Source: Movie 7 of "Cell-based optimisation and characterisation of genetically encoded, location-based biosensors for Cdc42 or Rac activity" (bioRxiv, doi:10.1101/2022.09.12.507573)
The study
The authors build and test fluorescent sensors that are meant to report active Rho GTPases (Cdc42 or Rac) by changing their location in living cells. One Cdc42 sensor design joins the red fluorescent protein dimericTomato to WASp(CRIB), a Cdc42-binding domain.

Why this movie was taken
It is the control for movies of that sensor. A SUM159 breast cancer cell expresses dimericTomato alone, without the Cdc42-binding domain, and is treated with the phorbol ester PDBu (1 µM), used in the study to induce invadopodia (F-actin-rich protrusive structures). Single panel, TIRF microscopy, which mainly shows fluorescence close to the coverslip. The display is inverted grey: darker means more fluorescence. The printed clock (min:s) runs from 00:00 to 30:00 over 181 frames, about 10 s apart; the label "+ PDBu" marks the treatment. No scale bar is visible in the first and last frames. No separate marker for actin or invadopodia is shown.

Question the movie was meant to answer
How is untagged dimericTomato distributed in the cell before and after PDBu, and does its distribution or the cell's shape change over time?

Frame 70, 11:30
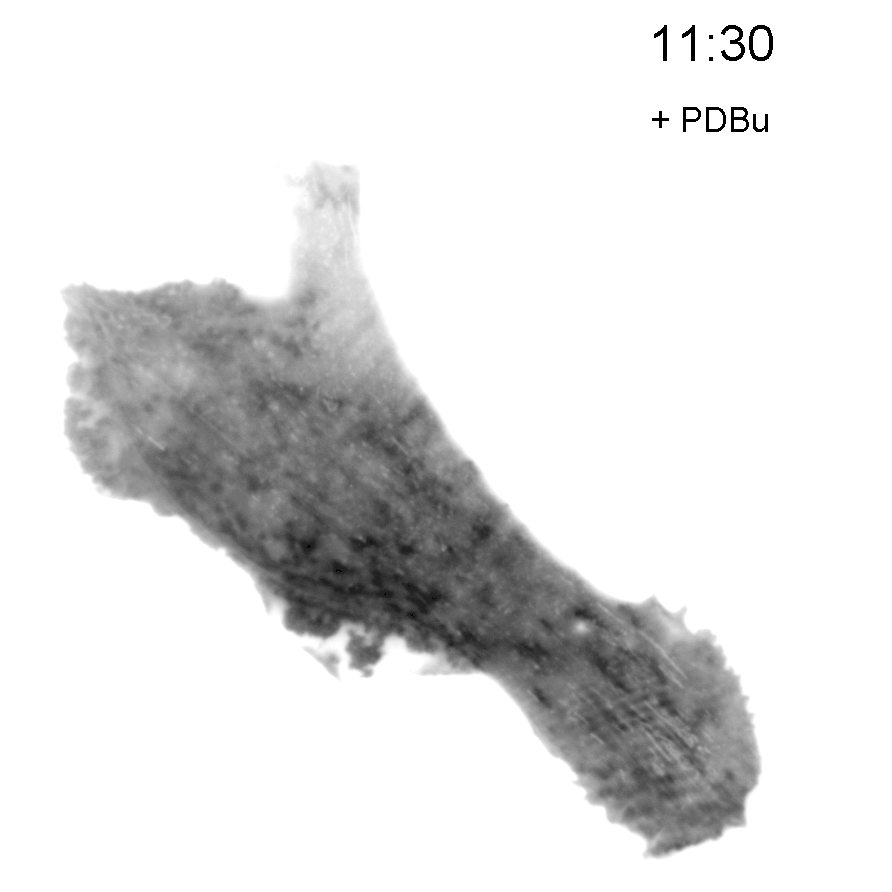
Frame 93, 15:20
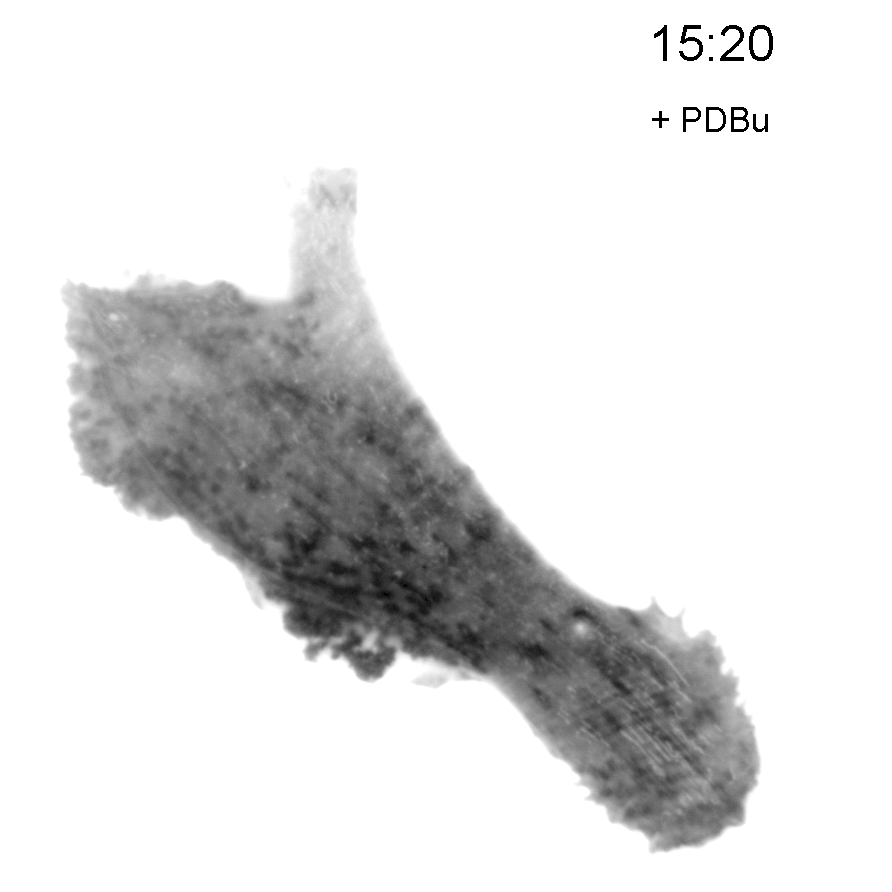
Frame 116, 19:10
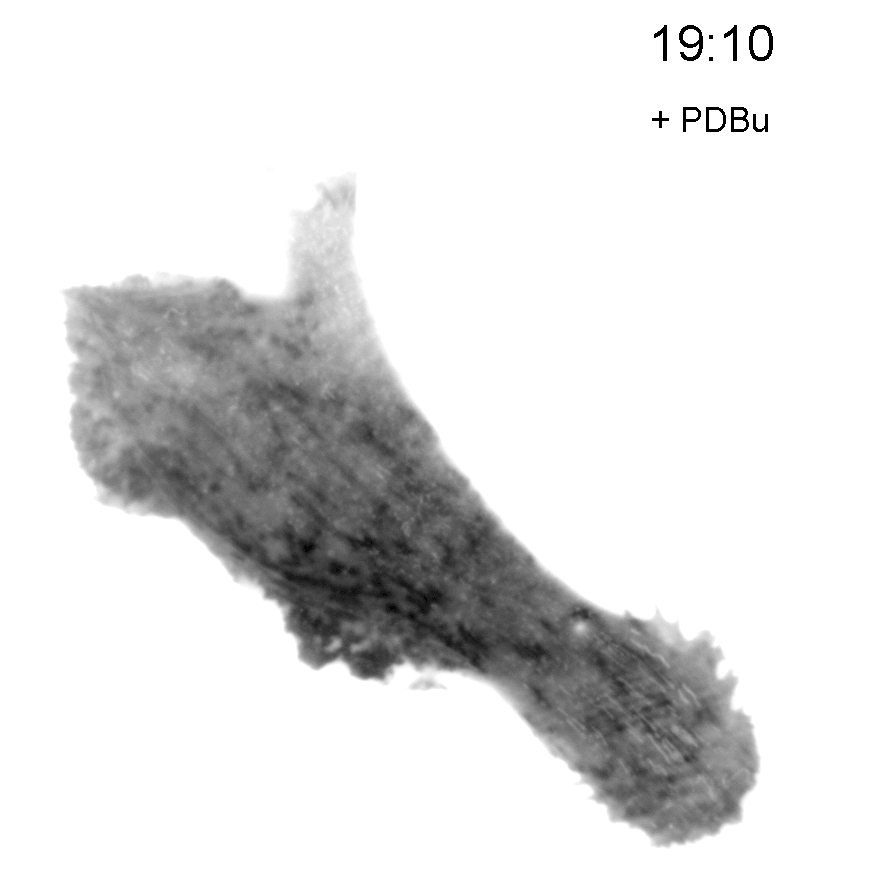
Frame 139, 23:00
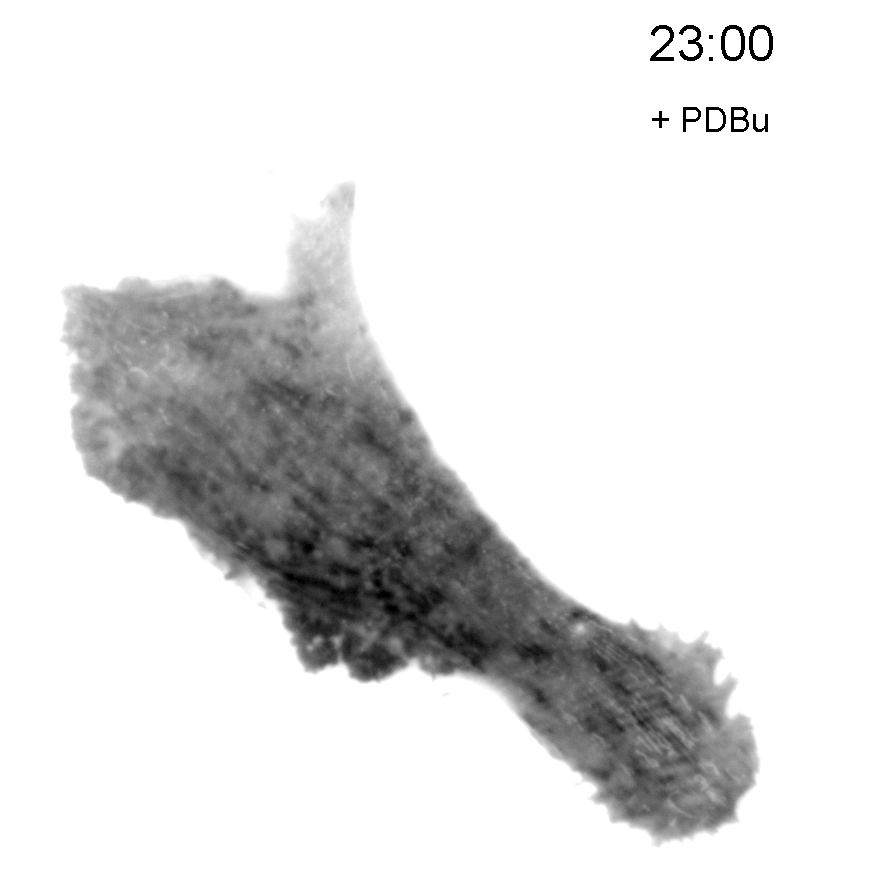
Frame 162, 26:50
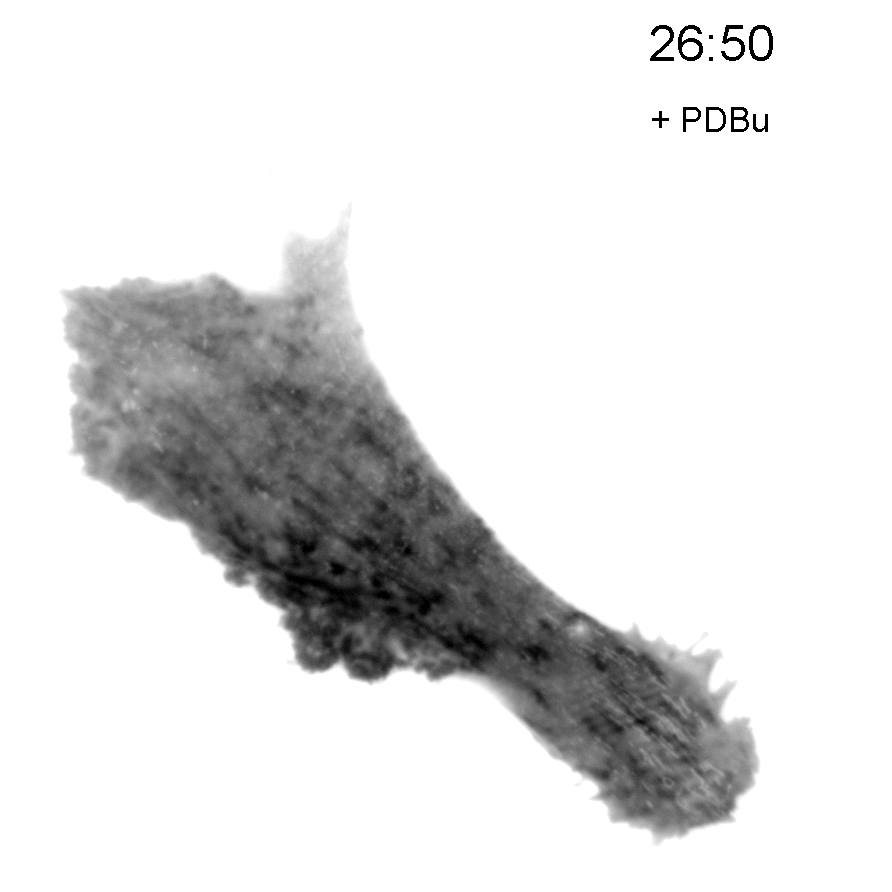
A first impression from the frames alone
A thin ruffling sheet is converted piecemeal into a stable lobed protrusion filled with passive cytosol. Faint flaps fold and vanish until about 08:30. A narrow dimericTomato-rich stalk then grows into the sheet (frames 57-70), splits into knobs (78-93), and the knobs merge into rounded lobes that keep their reach to the end. The movie shows cytosol entering as separate knobs, not as one advancing front. My inference is that a ruffle stabilises where parts thicken or settle on the glass. For sensor work this matters because the lobe outline resembles sensor-rich lobes in the companion movies, although here it stays no denser than the band beside it. The shape could therefore be shared while the strong enrichment is specific to the CRIB domain.

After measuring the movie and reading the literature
A fluttering cell edge settles into stable lobes
In one drug-treated cancer cell, a stretch of edge that flapped for several minutes became three lobes that stayed put and held an untargeted red protein about as strongly as the rest of the cell, so in this microscope a lobe alone does not show local signalling.

In one SUM159 cell expressing untagged dimericTomato, one stretch of edge begins to flap as the PDBu label appears and later carries three lasting lobes. No newly covered area is seen there in frames 8-10; faint flaps grow from frame 11. Dense new area rises from 700 pixels at frame 52 to 6579 at the end, with reach steady near 5.5 micrometres after frame 93 (scale inferred). Five other margins of the cell make almost none, although two also flicker.

What cannot be tested comes first: there is no adhesion, membrane, height or actin marker, no vehicle movie and only one control movie. Cause and mechanism are inference.

The flap-before-lobe part holds. In 3 of 3 lobes most final pixels (58-83%) had been covered, then lost their signal for at least 30 seconds, before turning dense. The 'separate knobs, not a front' part does not hold generally. A detached island appears in 1 of 3 lobes, mainly at the brightest threshold; the other two have none and fill in outward order (Spearman 0.91 and 0.81).

Some of my own evidence shrank on checking. The apparent ninefold calming of the edge is partly due to growing area; per edge pixel it is 1.7-fold for faint and 2.6-fold for dense material, and other margins show a similar area-based decline. The lobes keep their position, but their rims remain active.

The best account is ordinary: a ruffle that gains a local hold and consolidates. Settling and thickening both brighten a cytosolic protein in TIRF and cannot be separated here; the clipped background also hides material above the layer. Phorbol-ester ruffles, lamellipodial lift-off and stabilisation of ruffling edges by adhesions are published.

In the sensor movies dense edge area also grew at 4 of 4 margins tested, but loss of signal before filling was 36%, 3%, 36% and 59% of pixels against 71% in the control. The shared shape is partly supported; the head-and-neck was not tested there. Specific sensor enrichment of new lobes is not shown: new area relative to cell median was 1.12 in Movie 5 and 1.11 in the control, 1.42 and 0.82 in Movie 6. The strong sensor darkening visible elsewhere lies partly inside the original footprint and was not compared.

The paper says untagged protein did not accumulate. Fig 7C shows the lobes without comment, and Fig S5F shows a small protrusion in 1 of 2 other control cells. Control lobes stay below the neighbouring band (0.70-0.86). The modest lesson is that, in this one cell, lobes formed and brightened with no CRIB domain, so an inert reference colour in the same cell would be useful.

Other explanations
1) Height change only, of material already above the TIRF layer (about 12%). For: distal arcs look detached (frames 52-57) and clipping hides out-of-layer material. Against: gradual rise, progressive outward arrival. 2) Thickening or ordinary outward spreading of an attached edge (about 12%). For: Spearman 0.91 and 0.81 in 2 of 3 lobes, no islands there. Against: signal absent >=30 s before filling in 58-83% of pixels. 3) Blebs (about 3%). Against: sheet-like precursors, irregular holes, no expansion-retraction cycle. 4) Drift, focus or display artefact (about 2%). Against: five other margins. 5) Another cell's process sliding in (about 1%). Against: dense material joined to the cell at most thresholds. Invadopodial identity is compatible with the main reading and untestable: no actin or degradation marker.

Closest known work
Nearest: PMC4167701 (opened): poorly attached fibroblast edges ruffle, and local point adhesions reduce ruffling and are integrated into the lamellum. Same: local hold turns a ruffling edge into a lasting one. Differs: integrin marker, fibroblasts, filopodial adhesions, no PDBu. PMC2684528 (opened): protrusions need nascent adhesions to persist, otherwise retract within minutes. PMC8042924 (opened): PMA ruffles and lift-offs of lamellipodia in volume imaging; no lobe formation. PMC11507850 (opened): review listing phorbol-ester ruffles. PMC10234108 (opened): the source as published. PMC9794838 (tried, not available): PDBu invadopodia and Cdc42, could hold similar controls. PMC3206032: search listing only. Left as new: only this time-resolved example in a PDBu-treated SUM159 cell with an inert cytosolic protein.

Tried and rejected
'Separate knobs' as a general rule: 1 of 3 lobes. 'No advancing front': contradicted in 2 of 3 lobes. My earlier 'ninefold calming': mostly area normalisation; per edge pixel 1.7- to 2.6-fold. My earlier 'every pixel was sheet first': expected of any blurred edge, withdrawn. One-step touchdown: median rise 20 frames. Sensor-specific lobe enrichment: new area/cell median at f181 M5 1.12, M7 1.11, M6-left 1.42, M6-right 0.82, so it does not separate sensor from control in Movie 5 or M6-right; M6's cell median pools both cells, Movie 5 haze passes the cut, and enrichment inside the original footprint is excluded. Late registration of a small band box failed, unused. A washed-out Movie 5 view was redone.

